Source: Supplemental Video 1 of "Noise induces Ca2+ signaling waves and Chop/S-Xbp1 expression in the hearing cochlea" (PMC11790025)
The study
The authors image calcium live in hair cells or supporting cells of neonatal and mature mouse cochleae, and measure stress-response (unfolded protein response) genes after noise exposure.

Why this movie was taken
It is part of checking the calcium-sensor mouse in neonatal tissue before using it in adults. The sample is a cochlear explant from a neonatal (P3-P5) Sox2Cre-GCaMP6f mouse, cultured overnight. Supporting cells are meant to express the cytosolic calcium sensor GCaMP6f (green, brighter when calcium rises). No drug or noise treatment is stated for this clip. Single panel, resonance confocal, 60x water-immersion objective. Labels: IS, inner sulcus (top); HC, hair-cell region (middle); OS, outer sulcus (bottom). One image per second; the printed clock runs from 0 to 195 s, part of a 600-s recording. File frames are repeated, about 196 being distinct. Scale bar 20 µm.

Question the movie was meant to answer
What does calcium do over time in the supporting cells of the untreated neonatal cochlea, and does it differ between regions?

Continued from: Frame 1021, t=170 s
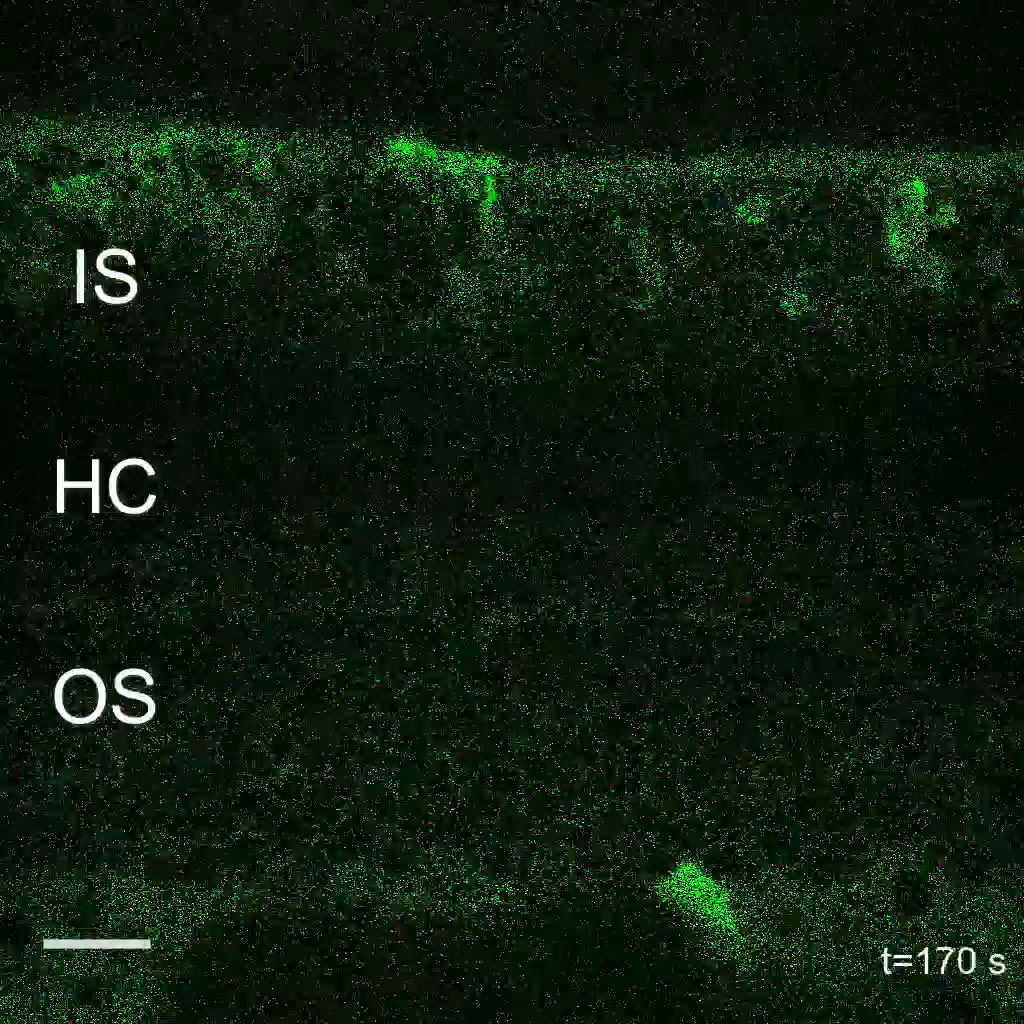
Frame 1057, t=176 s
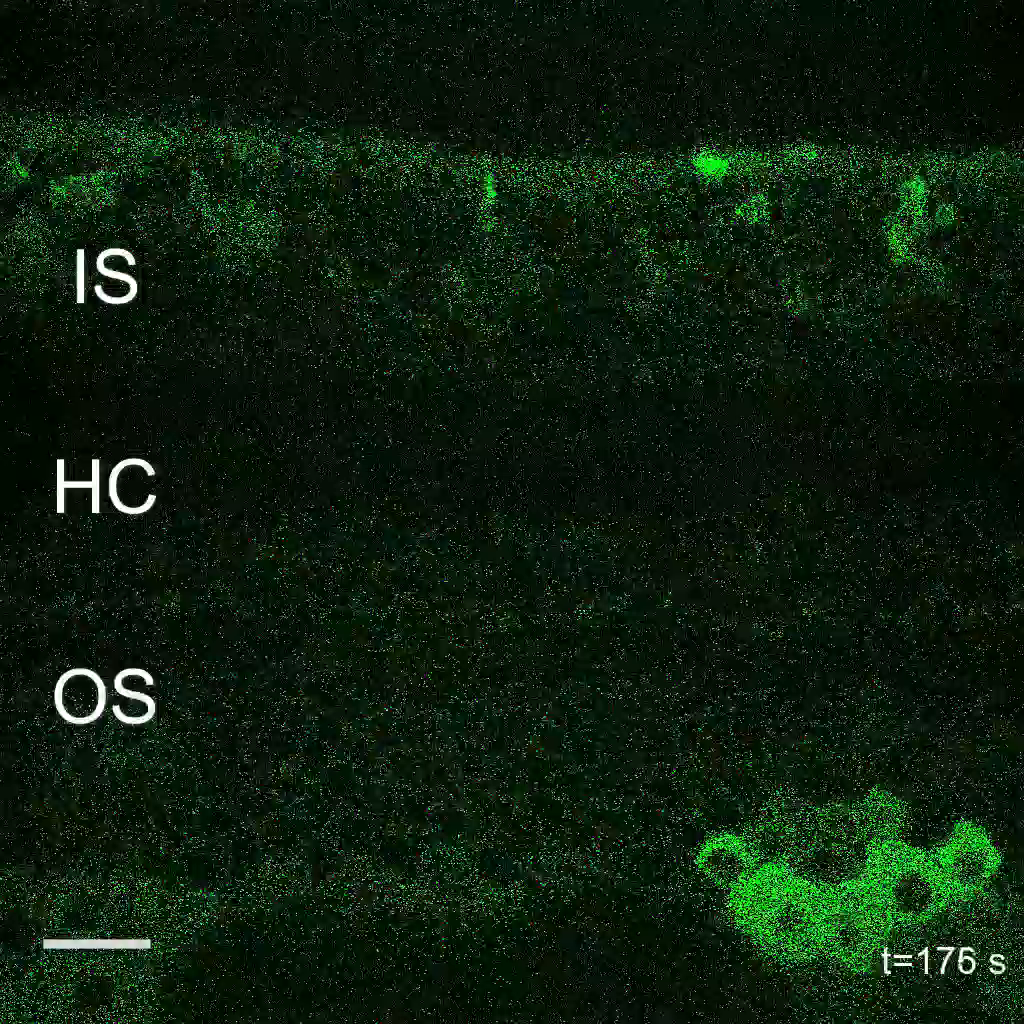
One outer sulcus cell again starts a wave that recruits its neighbours within one image. The elongated cell is dim by 171 s and the border then rests. At 175 s a border cell about 13 µm wide brightens, and by 176 s GCaMP6f fills roughly seven touching cells, nearly 60 µm across, around dark nuclei. The starter occupies the same place as the cell that fired at 4 s, and the recruited group has nearly the same outline as at 5 and 100 s. This points to a fixed, well-coupled set of cells, in which this cell sometimes fires first. Activity probably ran both ways along the border and, more weakly, toward the hair cells, about 30 µm in one image. Junctional IP3 and released ATP remain likely carriers. Much of the elongated cell's place stays dim, so it may still be refractory or was not reached.

In the inner sulcus, the 20 µm flat patch fades by 172 s. From 174 to 176 s another medial patch 10–15 µm wide is bright and shifts slightly along the edge, suggesting local release in adjoining cells, while the deeper profiles persist. The hair-cell band stays dark.

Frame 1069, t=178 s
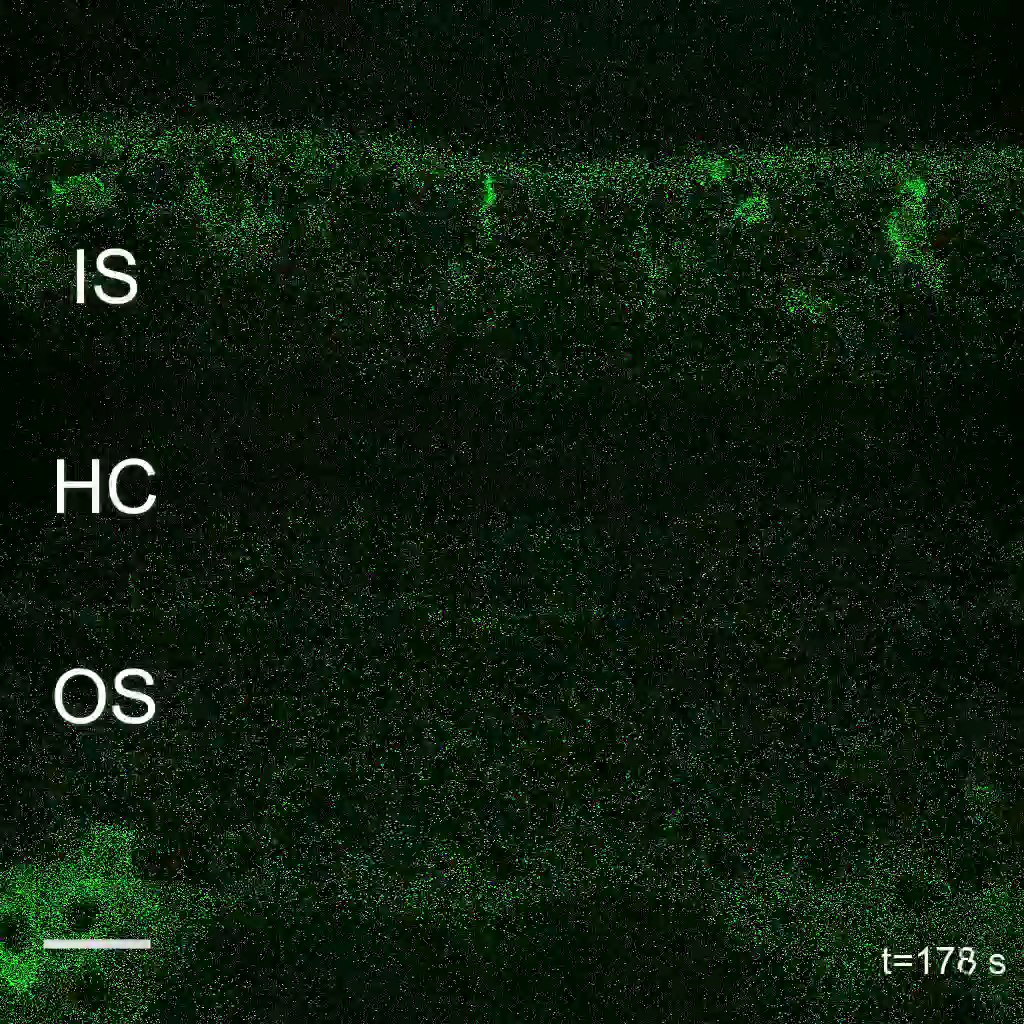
The outer sulcus ends one wave and starts another response far along the border. The seven-cell group falls to a faint glow within one image. Meanwhile, a cell at the edge of view, just beyond its outermost bright member, lights up and is dim by 178 s. A late-firing edge cell also followed the groups at 75, 100 and 149 s, which supports brief outward recruitment by junctional IP3 or released ATP.

In that same image a small spot appears at the opposite edge of view. By 178 s GCaMP6f is raised around dark nuclei across about 30 µm of touching cells there, so activity probably ran inward from that spot or from a source out of view. About 100 µm of border between the groups stays dim, favouring an independent start.

In the inner sulcus, the flat medial patch fades to a faint trace by 178 s, while the branching and thin profiles persist and a weak patch nearer the hair cells becomes slightly clearer. The hair-cell band stays dark.

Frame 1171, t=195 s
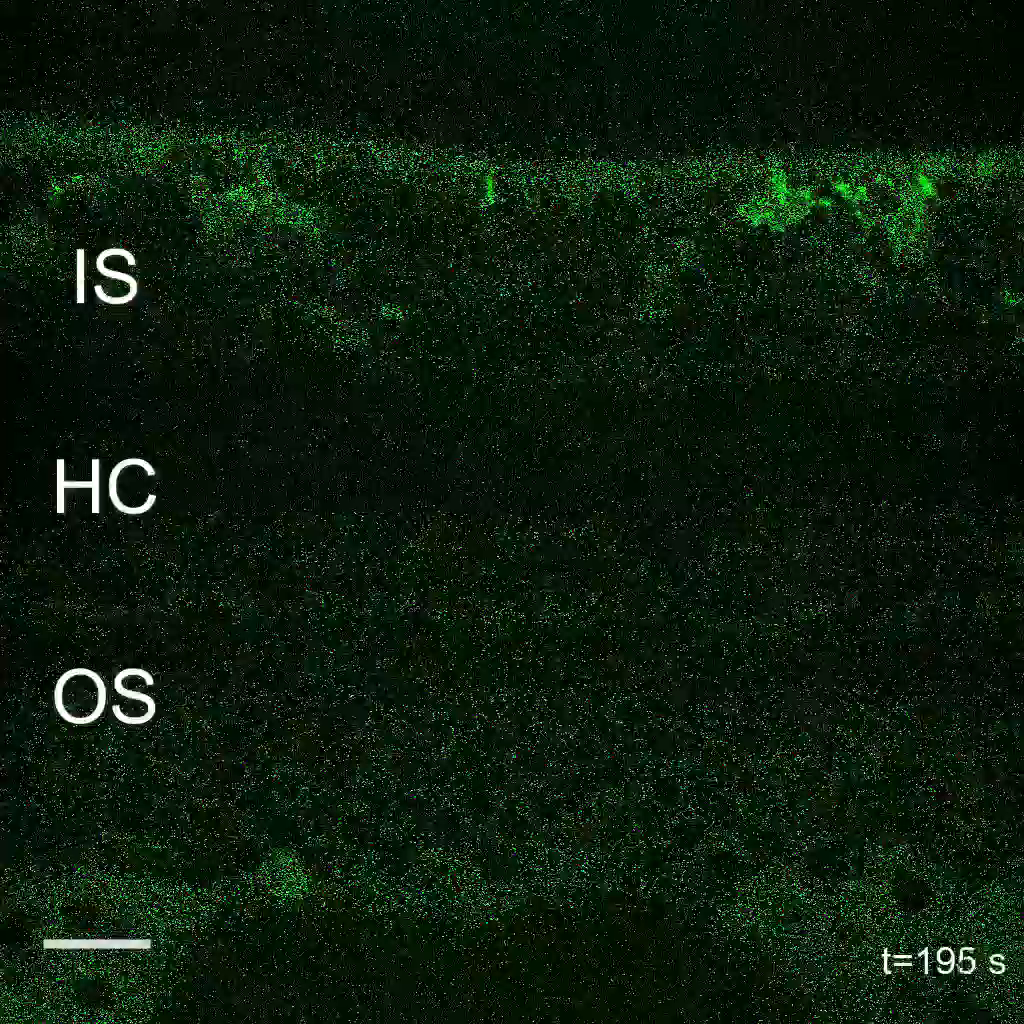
The inner sulcus launches another large calcium response, and this one starts toward the hair cells. At 185 s GCaMP6f rises in profiles up to about 30 µm from the medial edge, while the edge itself is still dim; by 186 s a flat medial patch is saturated, and by 187 s the response outlines dark cell profiles over about 40 µm, some 35 µm deep. ATP- and IP3-driven store release therefore probably spread from the deeper cells to the medial edge and then along it. The persistent profiles lie within or beside this group, so they are probably parts of responsive supporting cells rather than debris. The medial patch fades by 190 s; strands remain at 195 s. A second site about 80 µm away rises at 187 s, peaks at 188–189 s and fades, with no visible bridge.

The outer sulcus response at 178 s does not simply clear but travels. The signal moves along the border to the next cells at 179 s, to the middle group at 180 s and, more weakly, beyond it at 181 s, about 110 µm in some four seconds. This continuity fits gap-junctional IP3 or regenerative ATP release. From 189 s only one or two cells fire at a time. Both regions are thus spontaneously active: outer sulcus responses are brief and often mobile, inner sulcus ones longer-lasting. The hair-cell band stays dark.

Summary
Cochlear supporting cells in this untreated P3–P5 explant repeatedly raise and clear cytosolic calcium. In other cochlear work, released ATP activates P2Y receptors, IP3 frees stored calcium, and gap junctions and further ATP release recruit neighbours [PMC3408374]; pumps then clear the calcium. The clip fits this but does not test it.

From low calcium at 0 s, one outer sulcus cell fired at 4 s and a patch of neighbours followed. Outer sulcus responses then recurred throughout, often several within ten seconds and almost all among the large cells at the lateral border, with each cell usually bright for a single image. One group of about seven cells responded with much the same outline at 5, 36, 75, 100 and 176 s, and partly at 137 and 149 s. Activity also travelled along the border, in either direction, at 40–41, 98–99, 114–115, 133–135, 147–149 and 178–181 s, the last run covering about 110 µm.

The inner sulcus at first showed only weak or small signals, then a multicellular response from 78 s and prolonged activity from 88 s. Its brightest response advanced along the medial edge at 158–165 s; another began in deeper cells at 185 s and reached the medial edge at 186 s, leaving bright strands at 195 s. The hair-cell band showed no clear transient throughout.

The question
The movie answers this partly. It clearly shows that calcium rises and falls without a stated stimulus in both inner and outer sulcus, and that the regions differ here: most outer sulcus signals lasted one image and none more than about 5 s, whereas about a quarter of inner sulcus signals lasted 5 s or more, some tens of seconds, and they were concentrated medially. One explant, one plane and 195 s of a 600-s recording cannot show how general this is. Averaged over the clip, rows of cells in the lateral part of the hair-cell band show faint fluorescence above the level outside the tissue, so sensor may be present there at low level, though autofluorescence is not excluded; the medial part is at background and remains uninformative. The movie does not identify the ATP, IP3 or gap-junction steps.

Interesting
1. Outer sulcus cells reset quickly: one lone border cell fired at 15, 25, 37, 44, 53 and 64 s, while inner sulcus signals faded over several seconds or persisted. Faster calcium removal or shorter IP3 release could explain this. Confidence in the timing is high at one image per second, in the cause low. Faster imaging, single-cell traces and SERCA or plasma-membrane pump inhibition would test it.

2. Outer sulcus activity travelled at roughly 15–40 µm/s without a stimulus. Intercellular waves lateral to the hair cells had been thought not to arise spontaneously [PMC6484507], although spontaneous, uncoordinated activity has been seen in Hensen's cells [PMC8455828]. These border cells lie farther out and are probably Claudius or outer sulcus cells; being near the explant's edge may also excite them. Confidence in the movement is high, in the cell type moderate. Cell markers, apyrase, and P2Y or connexin blockers would help.

3. The inner sulcus front stalled at 165–166 s, and a new site rose beyond a dim gap at 167–170 s. ATP may have diffused past poorly responsive cells, or a second site may have started independently. Confidence in the linkage is low. Volume imaging with an extracellular ATP sensor and the same blockers would separate these.

